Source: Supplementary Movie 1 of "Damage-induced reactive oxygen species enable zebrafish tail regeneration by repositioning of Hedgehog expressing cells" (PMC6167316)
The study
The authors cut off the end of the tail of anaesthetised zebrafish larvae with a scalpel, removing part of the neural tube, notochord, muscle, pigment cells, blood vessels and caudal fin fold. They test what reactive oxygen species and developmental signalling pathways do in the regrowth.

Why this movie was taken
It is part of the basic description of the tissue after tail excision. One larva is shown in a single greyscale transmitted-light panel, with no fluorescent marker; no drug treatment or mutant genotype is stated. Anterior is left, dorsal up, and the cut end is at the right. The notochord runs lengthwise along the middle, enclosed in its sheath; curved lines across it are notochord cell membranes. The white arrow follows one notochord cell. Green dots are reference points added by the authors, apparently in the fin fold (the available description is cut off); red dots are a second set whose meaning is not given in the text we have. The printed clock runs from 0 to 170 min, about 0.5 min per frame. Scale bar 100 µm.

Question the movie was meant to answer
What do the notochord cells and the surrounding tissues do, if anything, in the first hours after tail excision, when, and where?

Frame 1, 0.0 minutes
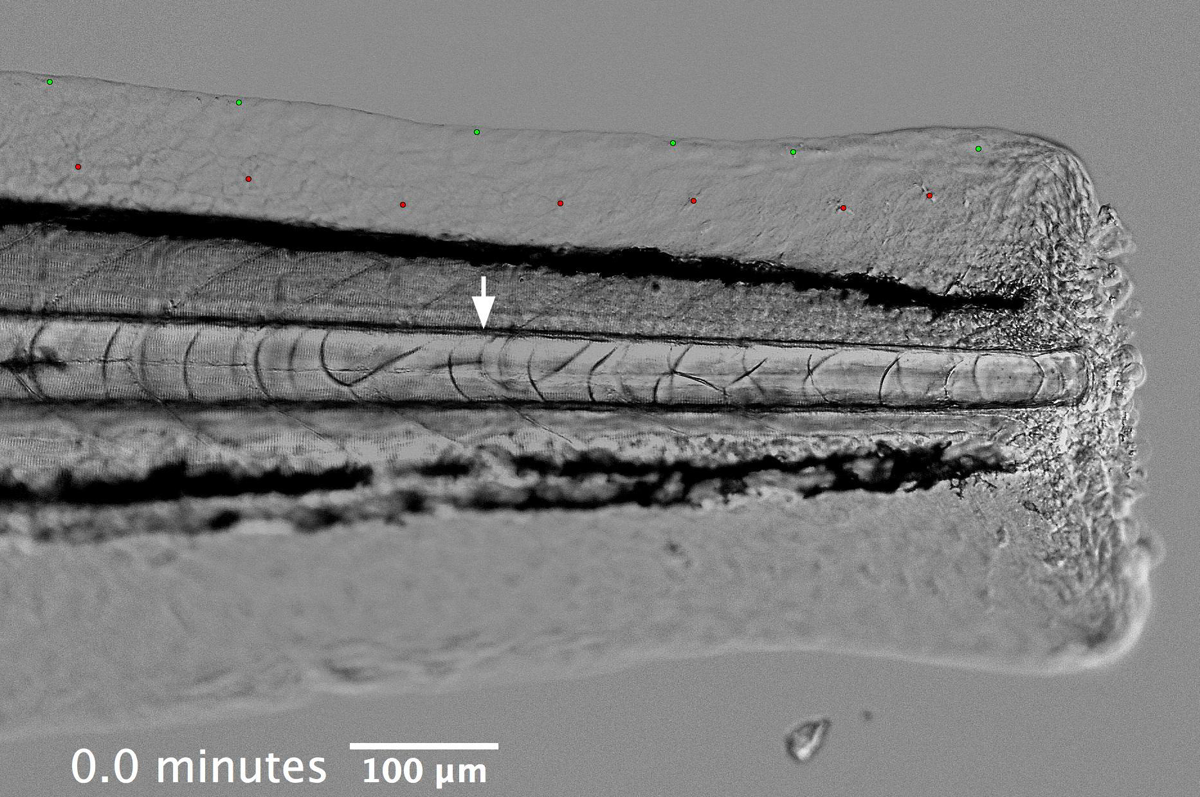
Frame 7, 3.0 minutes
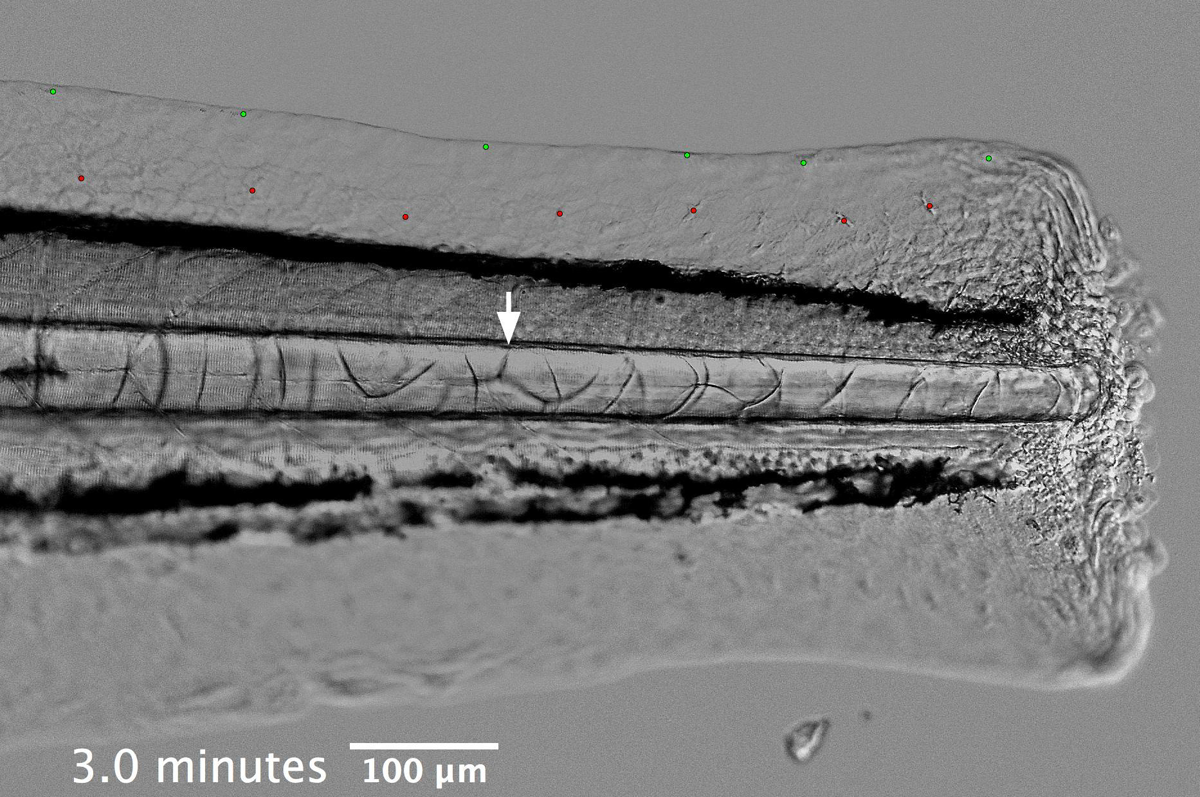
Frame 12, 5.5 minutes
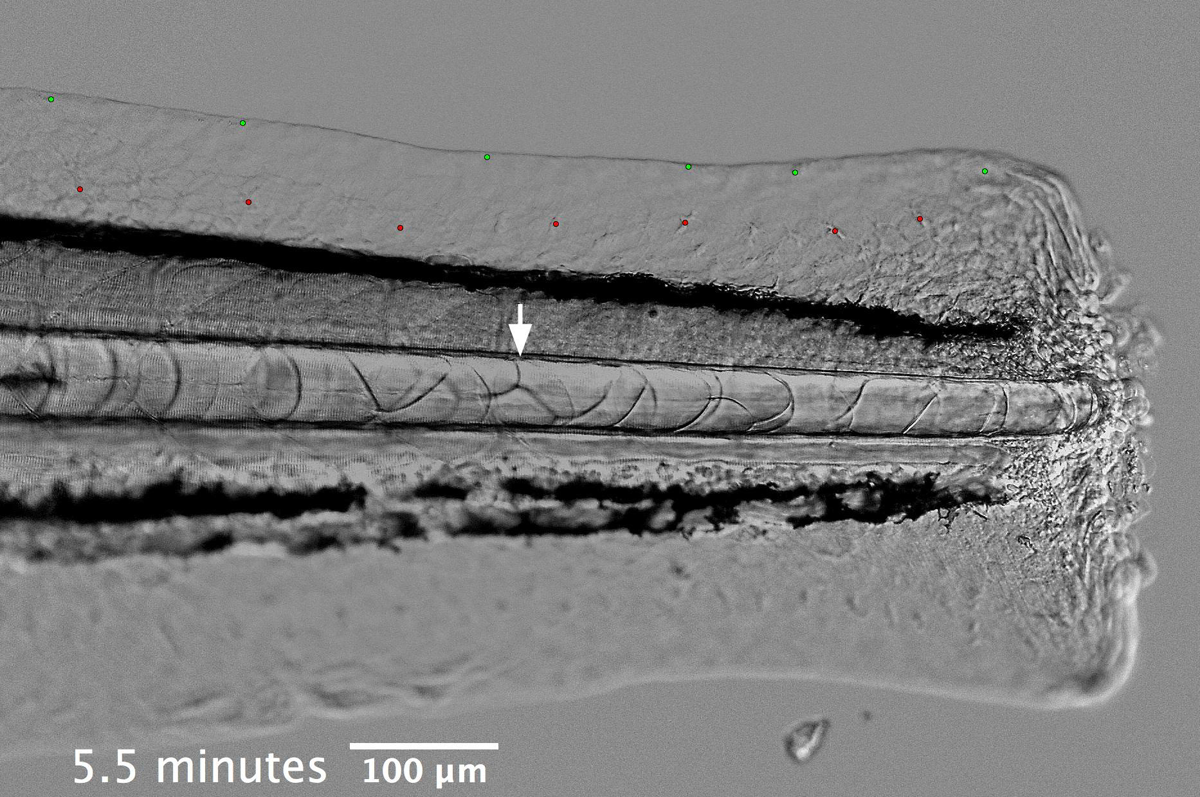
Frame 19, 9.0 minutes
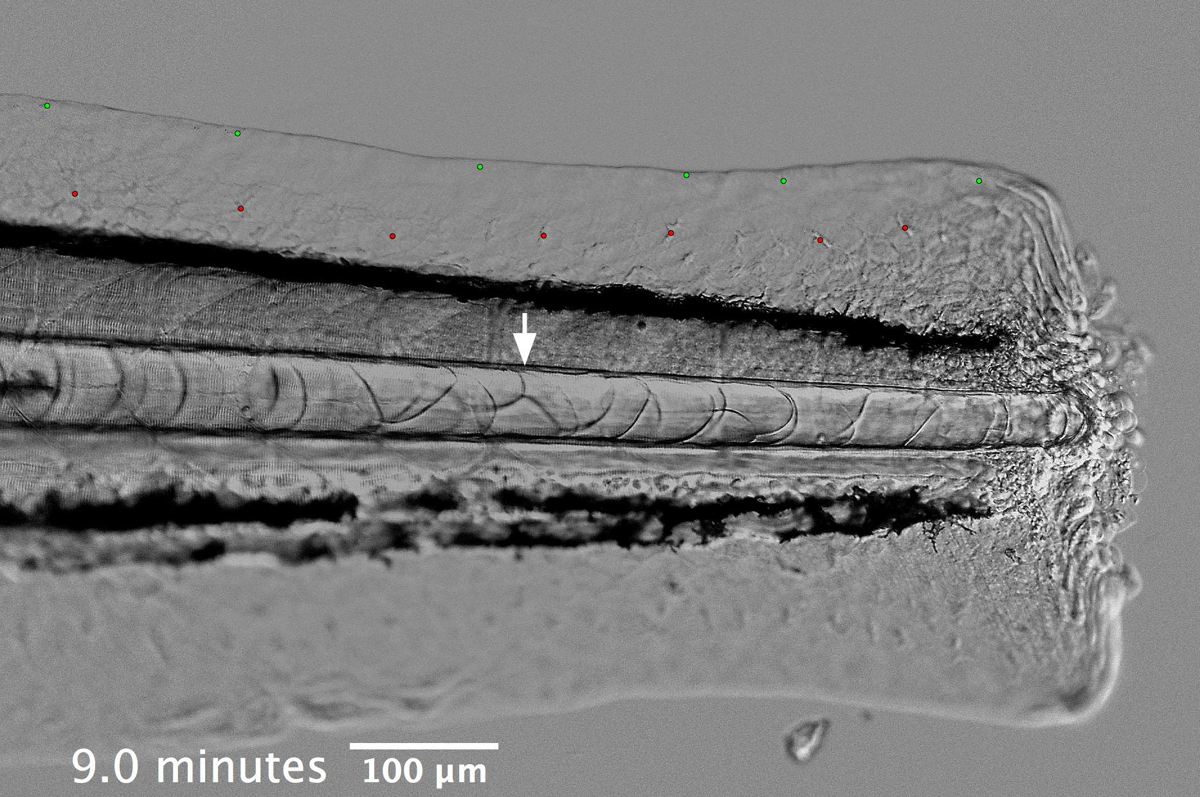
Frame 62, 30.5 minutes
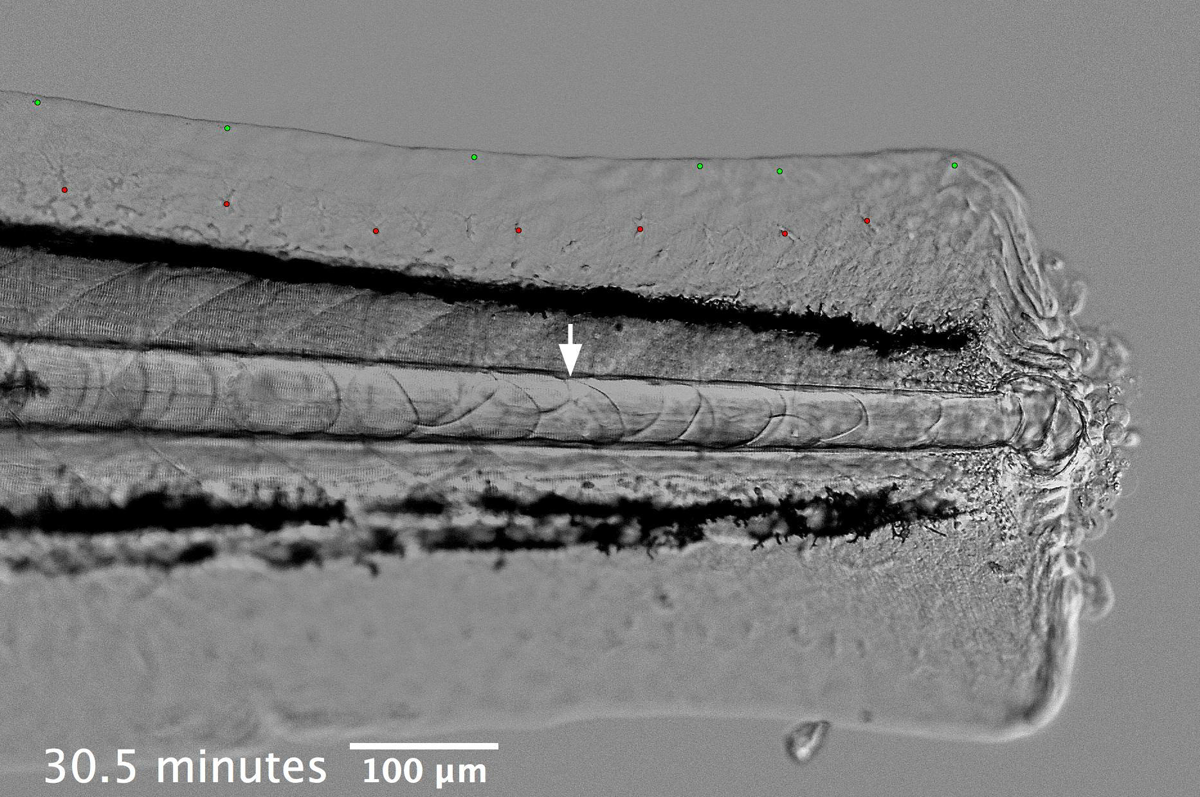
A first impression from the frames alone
The first fast slide may be a recoil from the cut, mechanically distinct from the later extrusion. Seen: at clock zero most notochord membranes bow toward the head. The column then slides posteriorly as a nearly uniform plug (3.5-6 µm/min), the bow reverses by 3-5.5 minutes, and the column nearly stalls at about 8-13 minutes before any bead is clear. The later flow differs: it is slower, graded along the rod and lasts for hours. Inference: a headward bow at the start could record an earlier headward displacement, for example cells pushed forward by the scalpel and held back at the sheath. The first 9 minutes would then be partly elastic rebound. Release of turgor through the new opening is the alternative, but it would more naturally start fastest at the cut, whereas this slide was almost uniform. The notes treat both phases as one process; they may have different drives.

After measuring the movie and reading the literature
Notochord slides fast, then slower, after cut
In one zebrafish larva with its tail cut off, the cells of the supporting rod slid fast toward the wound for about five minutes and then about three times more slowly; the movie does not support a simple springing back from the scalpel, and the cause stays untested.

The tests that would settle the cause cannot be run here: there is one larva, no uncut baseline, no view of the trunk ahead, and no second movie. The supplementary curvature plots could not be opened.

The notochord is a stiff tube packed with vacuolated cells. After tail excision its cells are pushed out at the wound. The first reader proposed that the first minutes are a rebound from the scalpel, separate from extrusion.

What is seen: five of five traced membranes bow headward at clock zero and pass flat within about 1-3 min; four of five reach a clear tailward bow. Relative to body tissue the column slides at 3-7 µm/min, then slows sharply at 5.1-6.4 min in eight of eight windows. Later flow is graded, 0.8 to 2.8 µm/min from head end to stump. Debris and a body pigment cell stay still.

What fails: the near stall at 8-13 min. The trunk is retracting headward then; against the body, the cells keep 83-117% of their later speed.

Recoil is not supported, though not excluded. Mounting took four minutes, yet speed rises between minutes 0-2 and 2-4 in six of eight windows; it falls in two. The bow is not larger near the blade, and the last membranes there already bow tailward. The authors report that DPI- or PP2-treated fish resemble uncut fish in curvature. In favour of recoil, speed is lowest at the head end.

The authors attribute the bow flip to pressure, perhaps from trunk shortening. Timing evidence is mixed. Dorsal and ventral tissue shorten measurably only at 4.0-4.5 min, but the authors' own red dots do so by 0.5-2 min. I therefore do not claim that the slide comes first. In view, the slide slows about threefold while shortening is at its fastest, and flow gradients predicted from visible shortening miss the measured ones in most time bins. Even so, 0.55-0.82% shortening over an assumed 2-3 mm of unseen trunk could supply the early slide, so the authors' model stands as a live rival.

The coverslip is another. It was placed just before imaging, the tail drifts about 20 µm in the same minutes, and drift and slide steps correlate moderately.

Left as new beyond the source paper is the two-speed course and its poor match to visible shortening, in one fish. The best inferred reading is a passive push entering from ahead of the field. The decisive test is an uncovered larva imaged from before the cut, with rod and whole trunk tracked together.

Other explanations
1. Trunk shortening pressurises the rod and drives the fast phase (authors' model). About 20%. For: red dots shorten from the first 0.5-2 min. If the rod kept its width, only 0.55-0.82% shortening over an assumed 2-3 mm of trunk ahead would supply the 16.4 µm seen at the head end by 4 min; the red dots reached 0.8% by then. Against: in view, shortening is fastest at about 4-10 min while the slide slows about threefold, and the gradients do not match.

2. Coverslip or settling squeezes the body. About 17%. For: coverslip placed just before imaging; drift in the same minutes, moderate step correlation. Against: slide precedes the drift; the bow change is reported in control fish and not with DPI/PP2, though I could not see whether those fish were also covered.

3. Elastic recoil from scalpel push (first reader). About 10%. For: a distinct fast phase and a headward bow at the start; 2 of 8 windows do slow between 0-2 and 2-4 min, and speed is lowest at the head end, as a push from the cut would predict. Against: mounting took 4 min, yet speed rises in 6 of 8 windows; bow is not larger near the cut and the last membranes bow the other way; 5 of 5 traced membranes pass flat and 4 of 5 reach the opposite bow; cut fish given DPI/PP2 resemble uncut fish, though drugs may alter the starting state. Not excluded without an uncut baseline.

4. Stage or image drift. About 1%: debris and body pigment stay still.
5. Active migration. About 2%: cells keep order and centres lead edges.

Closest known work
Nearest: PMC6167316 (the source, opened). Same movie, same bow flip, same passive-pressure idea. Left as new: the fast and slow speeds with a break at 5-6 min, and that slide speed does not follow the shortening rate in view, in this one larva.
PMC8327291 (opened): in embryos, notochord expansion moves cells tailward relative to neighbours; ablating anterior notochord reverses displacement of cells behind the cut, and nuclei tilt accordingly. Same: internal load displaces cells and shape reports direction. Differs: embryo at onset of vacuolation, no tail excision, hours.
PMC6309551 (opened, keyword passages): notochord amputation protocol and wt1b response; no early kinetics found.
PMC4074850 (opened, keyword passages): Xenopus notochord hedgehog in regeneration; early slide not found.
PMC5811212 (abstract only): wt1b sheath cells plug notochord wounds.
PMC7012607 (abstract only): vacuoles absorb compression.

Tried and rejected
Stage drift. The 8-13 min stall as a real stop. Single exponential relaxation (worse in 8 of 8 windows). My own first claim that the slide clearly precedes shortening: withdrawn, because the red dots shorten by 0.5-2 min. Visible shortening as sole cause of the flow gradient: mismatch in most time bins. Sheath deflation as full explanation: diameter changes inconsistent along the rod and focus-limited. First pigment-cell control contaminated, replaced. Dorsal windows at 450-650 px, likely disturbed by the moving arrow, left out of the background fit.

